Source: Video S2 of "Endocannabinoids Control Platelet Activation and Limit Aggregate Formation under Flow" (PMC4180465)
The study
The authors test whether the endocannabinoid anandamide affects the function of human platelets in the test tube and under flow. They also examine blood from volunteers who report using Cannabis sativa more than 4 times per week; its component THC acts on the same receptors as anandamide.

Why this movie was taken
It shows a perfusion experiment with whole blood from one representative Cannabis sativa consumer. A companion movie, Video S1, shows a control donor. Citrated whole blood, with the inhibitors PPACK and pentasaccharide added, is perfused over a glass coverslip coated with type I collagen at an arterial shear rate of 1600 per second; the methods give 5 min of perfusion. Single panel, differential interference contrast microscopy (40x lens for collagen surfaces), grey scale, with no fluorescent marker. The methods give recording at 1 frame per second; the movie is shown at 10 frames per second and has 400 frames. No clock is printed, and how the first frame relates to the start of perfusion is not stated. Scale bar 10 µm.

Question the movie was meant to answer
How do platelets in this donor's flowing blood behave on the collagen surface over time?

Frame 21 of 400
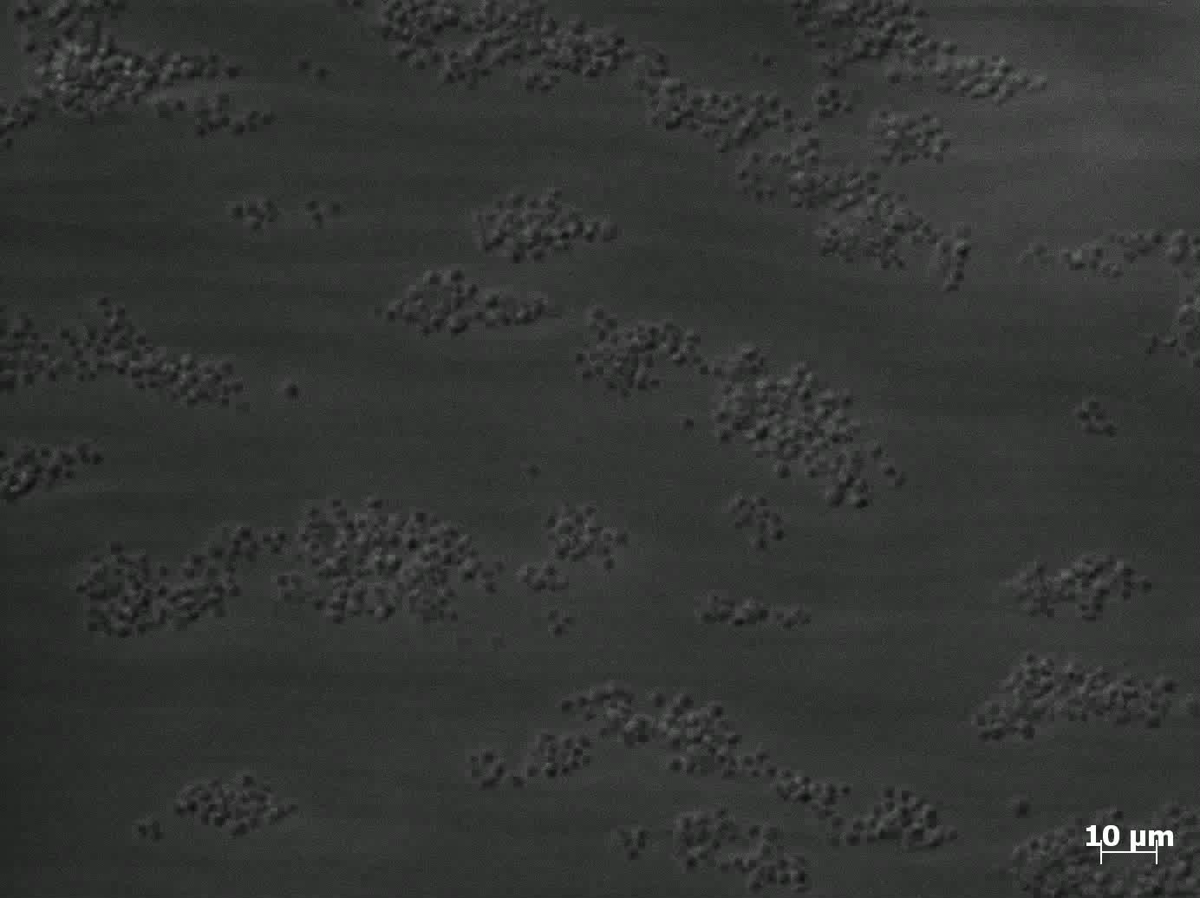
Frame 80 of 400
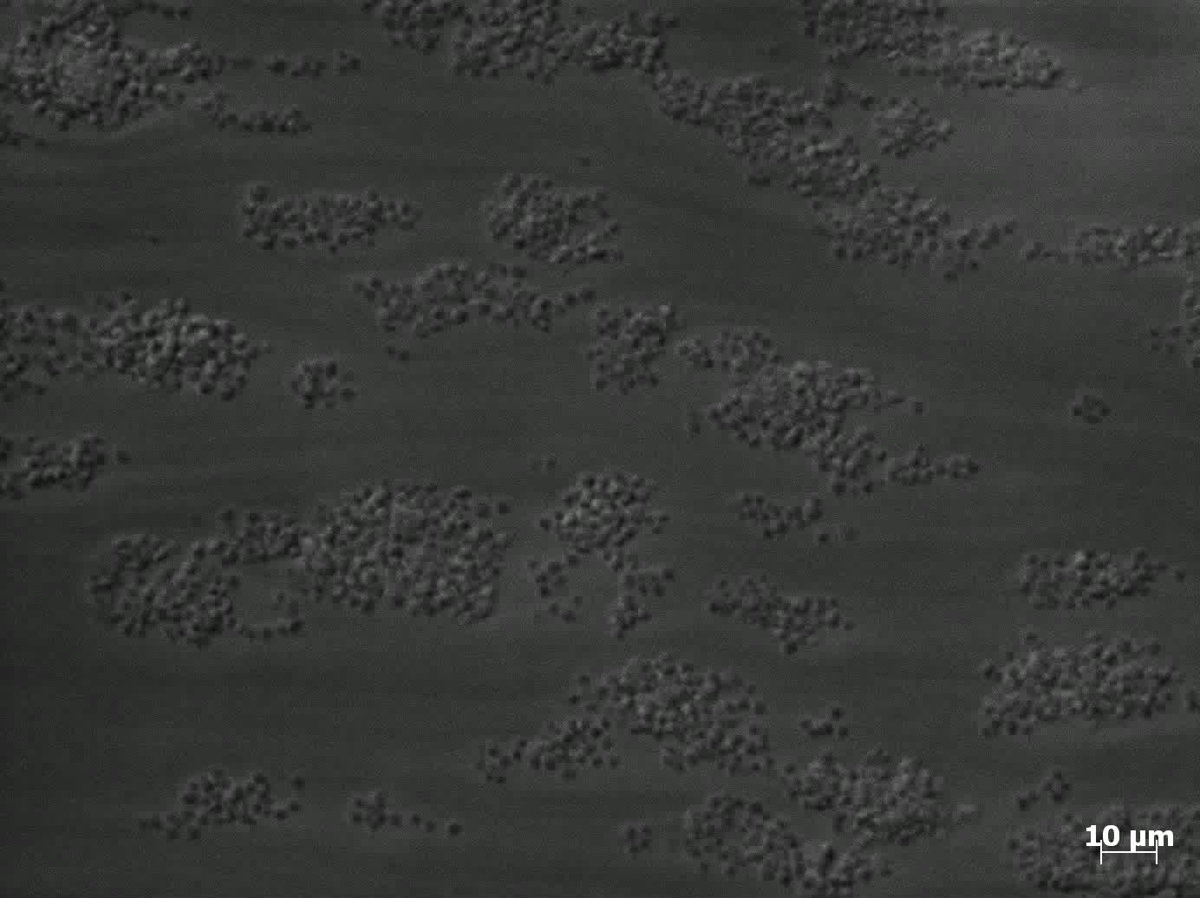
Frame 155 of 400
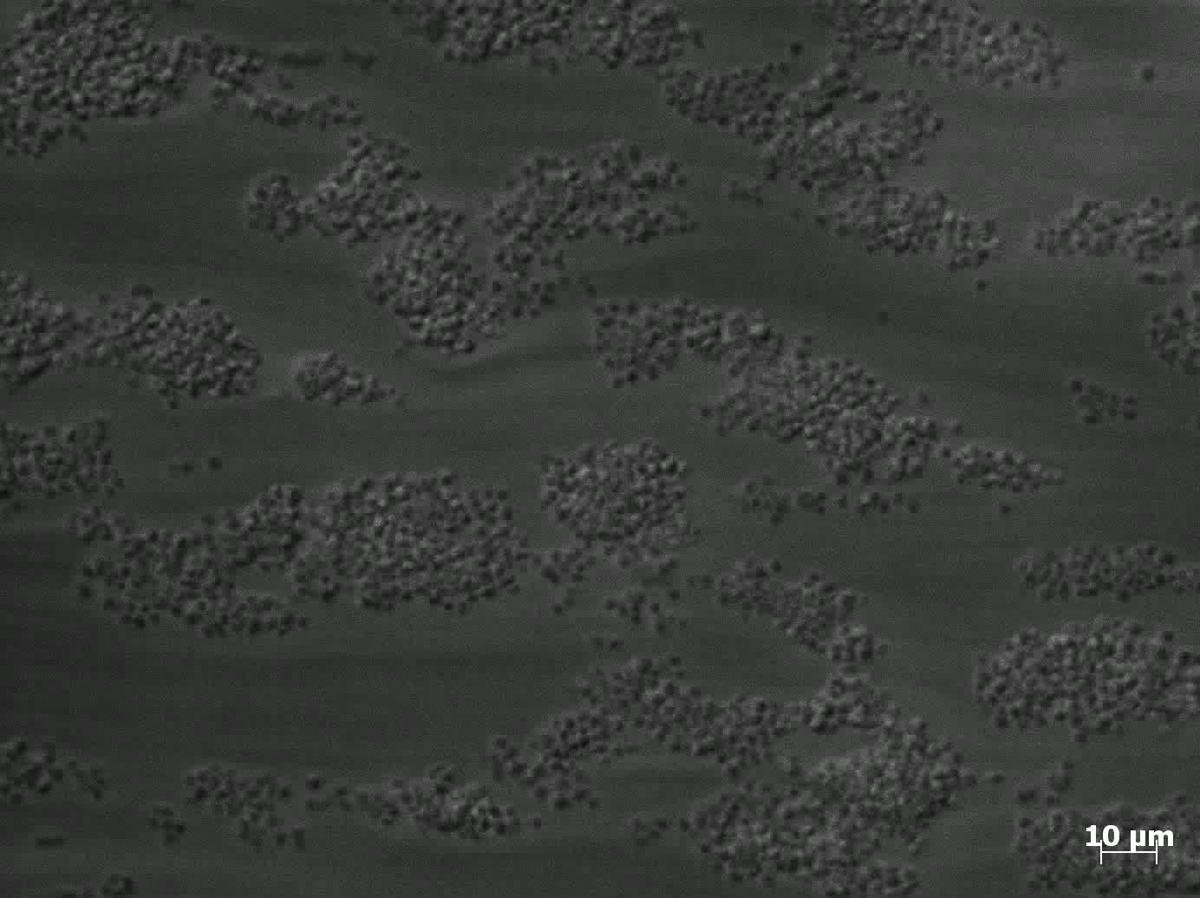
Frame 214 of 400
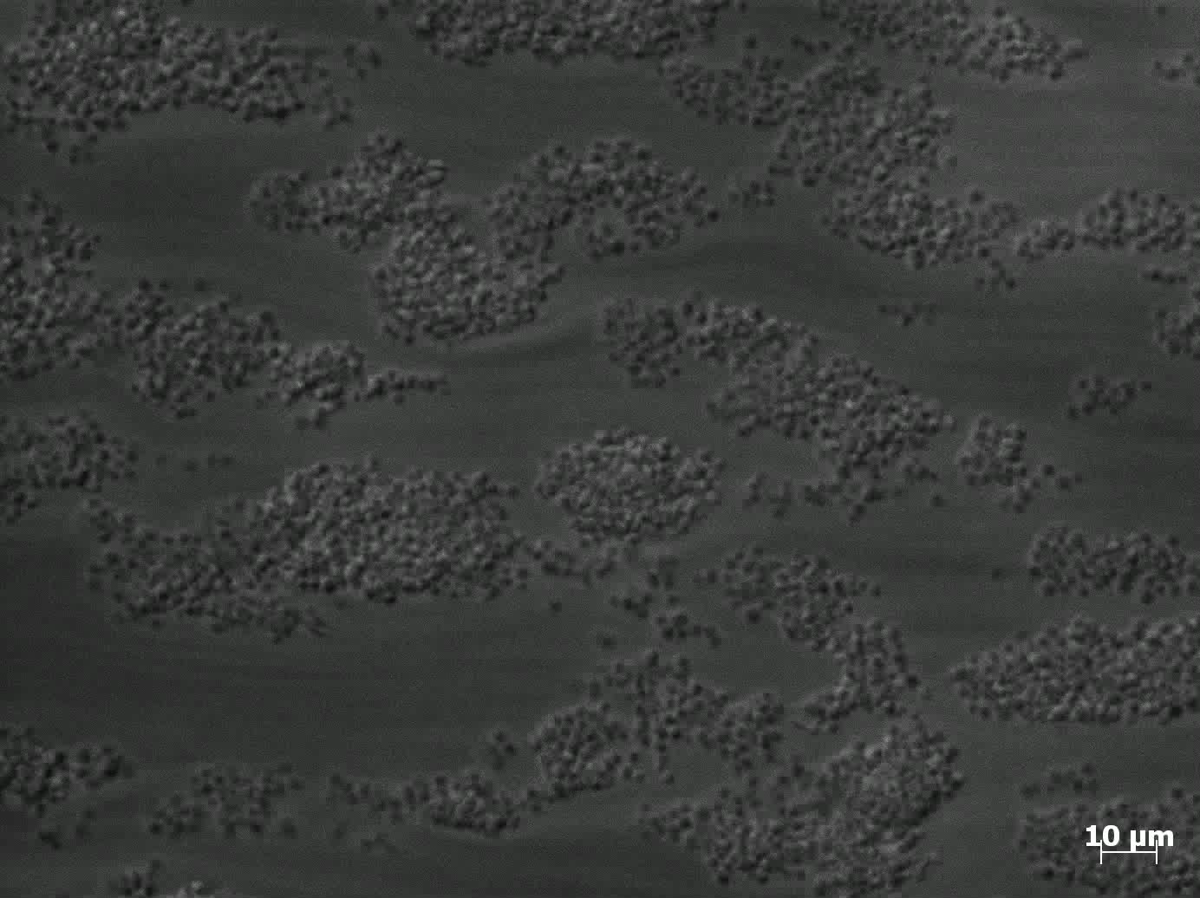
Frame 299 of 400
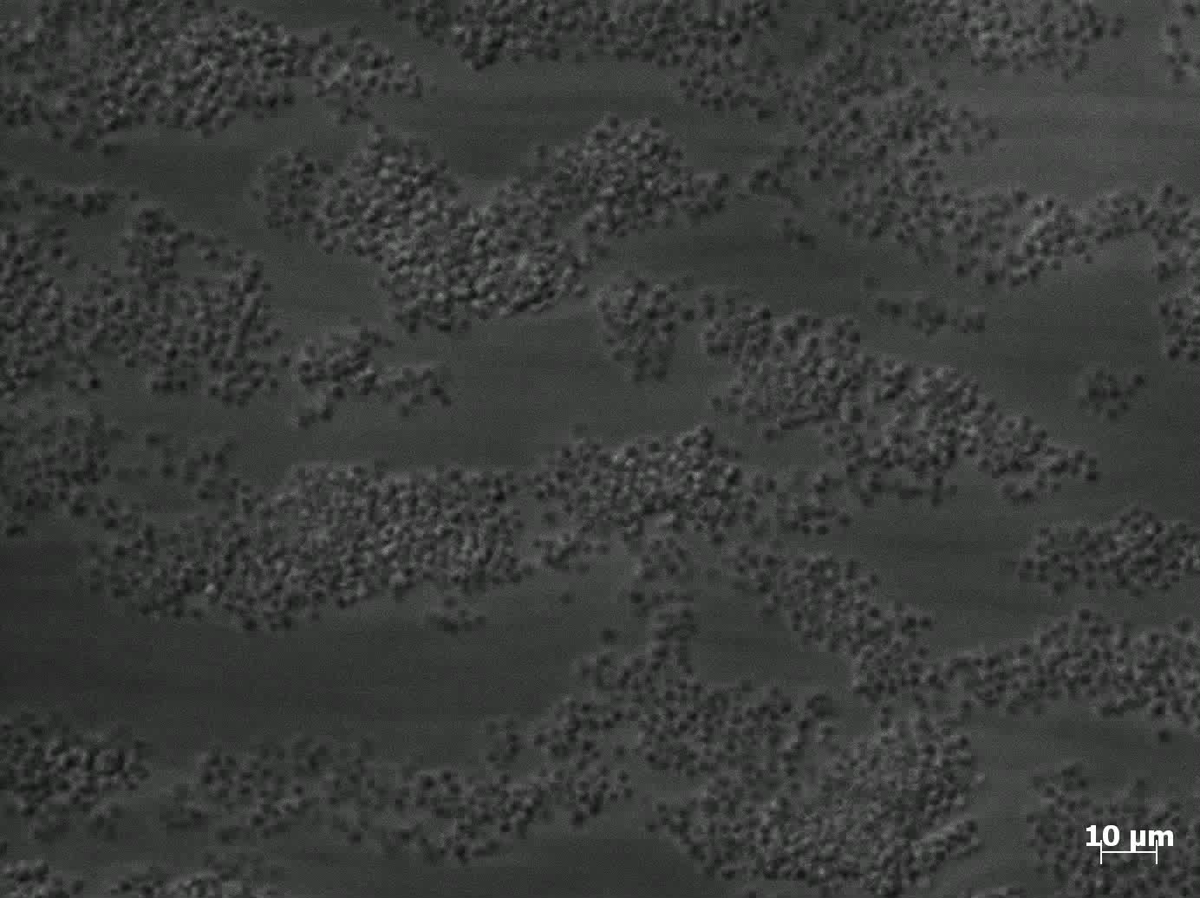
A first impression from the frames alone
Thickening may limit itself: clumps slide downstream as cohesive groups, and raised ones flatten into distinct cells. Seen: platelets move in groups rather than only one by one. In the first two events the clump looks raised and blurred, slides downstream, stops and resolves into distinct cells. The limb also moves as a group, then breaks. Known: drag rises as an aggregate protrudes into shear, and αIIbβ3 bridges can hold platelets together. Inference: platelet-platelet bonds may outlast the bonds beneath, so each mound grows until drag exceeds its basal grip. This would turn attempted stacking into lateral coverage and keep aggregates shallow without requiring poor platelet capture.

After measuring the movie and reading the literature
Small platelet patches slide downstream together
In one movie of flowing blood from one cannabis user, small patches of platelets on collagen slide a few micrometres downstream together, but the movie cannot show that growing tall makes them slip or that sliding keeps the clumps flat.

What could not be tested comes first. The movie records no height, no cells beneath a clump and no intervention, and its control gives no usable slip rate. The cause of sliding is therefore inference, and all counts come from one donor's single field.

What is seen: platelets do not only land and leave one at a time; small patches slide downstream together. In two of three named events a patch moves cohesively. In the first, three tracked places move 14-20 px (2.5-3.5 µm) while four comparison places move 1-5 px downstream, though one shifts 10 px across the flow. In the second, a bright clump moves at least 22-25 px by tracking, about 90 px by eye, and lodges as a bridge to a neighbour. In the third, the limb deforms and tears and was not clearly raised first. The complete story, raised then flattened, is measured in none of three: the first stays bright after sliding, and the second's fall in brightness partly means it left the box.

An unbiased search, with new arrivals excluded, gives 53 of 56 coherent detections downstream. One slide can fill several detections, and slow creep like the first event is missed. Drift is too small to explain the bias.

The proposed mechanism is a height limit. By brightness, a weak stand-in, slip sites do not exceed matched static sites (-0.21±0.22) or brighten more beforehand (0.10 against 0.09), and the brightest fifth slips least. In its favour, the first two clumps look bright, and the second brightens before moving. Relative to background, the stand-in separates the thickening control from this movie only modestly. Of newly covered blocks, 120 of 1,555 lie near detected slips; so do 54 of 687 lost blocks. Slips accompany local turnover, but a main role in spreading is not supported.

The control's first 72 frames contain no downstream slip of a pre-existing patch, but the donor's contain only one; later control frames are filled with red cells and saturation.

The favoured but untested explanation is weak stabilisation of the aggregates; ordinary edge behaviour shared with controls remains a serious rival. The paper already reports unstable aggregates in consumers and dispersal to a monolayer after anandamide and washing, but not sliding patches in the passages read. The nearest paper opened shows that Syk inhibition makes collagen-bound aggregates loosen and spread. What remains new is a time-resolved view of small patches sliding during growth, in one movie.

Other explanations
1) Ordinary behaviour of edges of any aggregate under flow, controls included: edges over poor collagen contact are pulled along. Not separable from the best explanation, because the control is unreadable after frame 72 and both movies have too few slips before it. Likelihood 0.3.
2) First reader's self-limiting mound. For: E1 and E2 look bright or raised, E2 brightens before moving, and slip sites become slightly brighter than matched sites 8 frames after onset (0.15±0.29, within error). Against: E3 is not clearly raised and breaks; about 66 slip detections show no brightness excess or extra rise against matched blocks; the brightest fifth slips least. Coverage: 120 of 1,555 newly covered blocks (7.7%) and 54 of 687 lost blocks (7.9%) lie near detected slips. That is more than the roughly 1% of the field in such neighbourhoods per time step (about 3% over the three steps pooled), so slips do go with local turnover, but gains and losses are in proportion. Slow slides are missed and the proxy is weak, so it is disfavoured, not excluded. Likelihood 0.1 as main cause of shallowness.
3) Artefact (drift, focus, compression, sequential arrivals). Drift about 0.05 px/frame; neighbours nearly static downstream; 53 of 56 asymmetry survives exclusion of arrivals. Likelihood 0.05. Local defocus could still explain the 'raised, blurred' look, but not the sliding.

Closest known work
PMC8745592 (opened), nearest: Syk inhibition over preformed aggregates on collagen at 1000/s makes them loosen and spread, most platelets retained at first, then slow detachment to a monolayer; ADP and TxA2 blockade act alike. Same: weakened aggregates on collagen under arterial shear spread out. Differs: post-perfusion disaggregation scored every 60 s. Left as new: patch tracking at 1 frame per second during growth, in one movie.
PMC10275038 (opened): model in which thrombus motion follows interplatelet bonds against drag; masses break away and can lodge downstream. Differs: stenosis simulation with large emboli.
PMC5576334 (opened): β3-phosphorylation mutant mice form unstable thrombi that wash away, with impaired collagen adhesion under shear. Differs: in vivo, whole thrombi lost.
PMC7037340 (opened): assay variables on collagen; passages found contain nothing on sliding.
PMC9192180 and PMC6416331 (not opened, search openings only): contraction of platelet aggregates is weakened by inhibitors; no sliding in the openings.

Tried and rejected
Full-resolution block matching timed out; redone at half resolution. Raw donor-control slip rates: rejected, red cells and saturation fill the control after about frame 72 and motion there goes both ways. Comparing slip sites with all static blocks (-0.71±0.24): unfair because slips sit at edges; matched blocks used. Control 'upstream contraction' near frames 49-53: probably a focus or stage step, as separate parts of the field moved together beside a defocused frame. Tracking cells beneath a clump: impossible in single-plane DIC. Tracking E2 past about 25 px failed, so its full path is by eye. Counting detections as separate events: rejected, because one slide spans several windows.

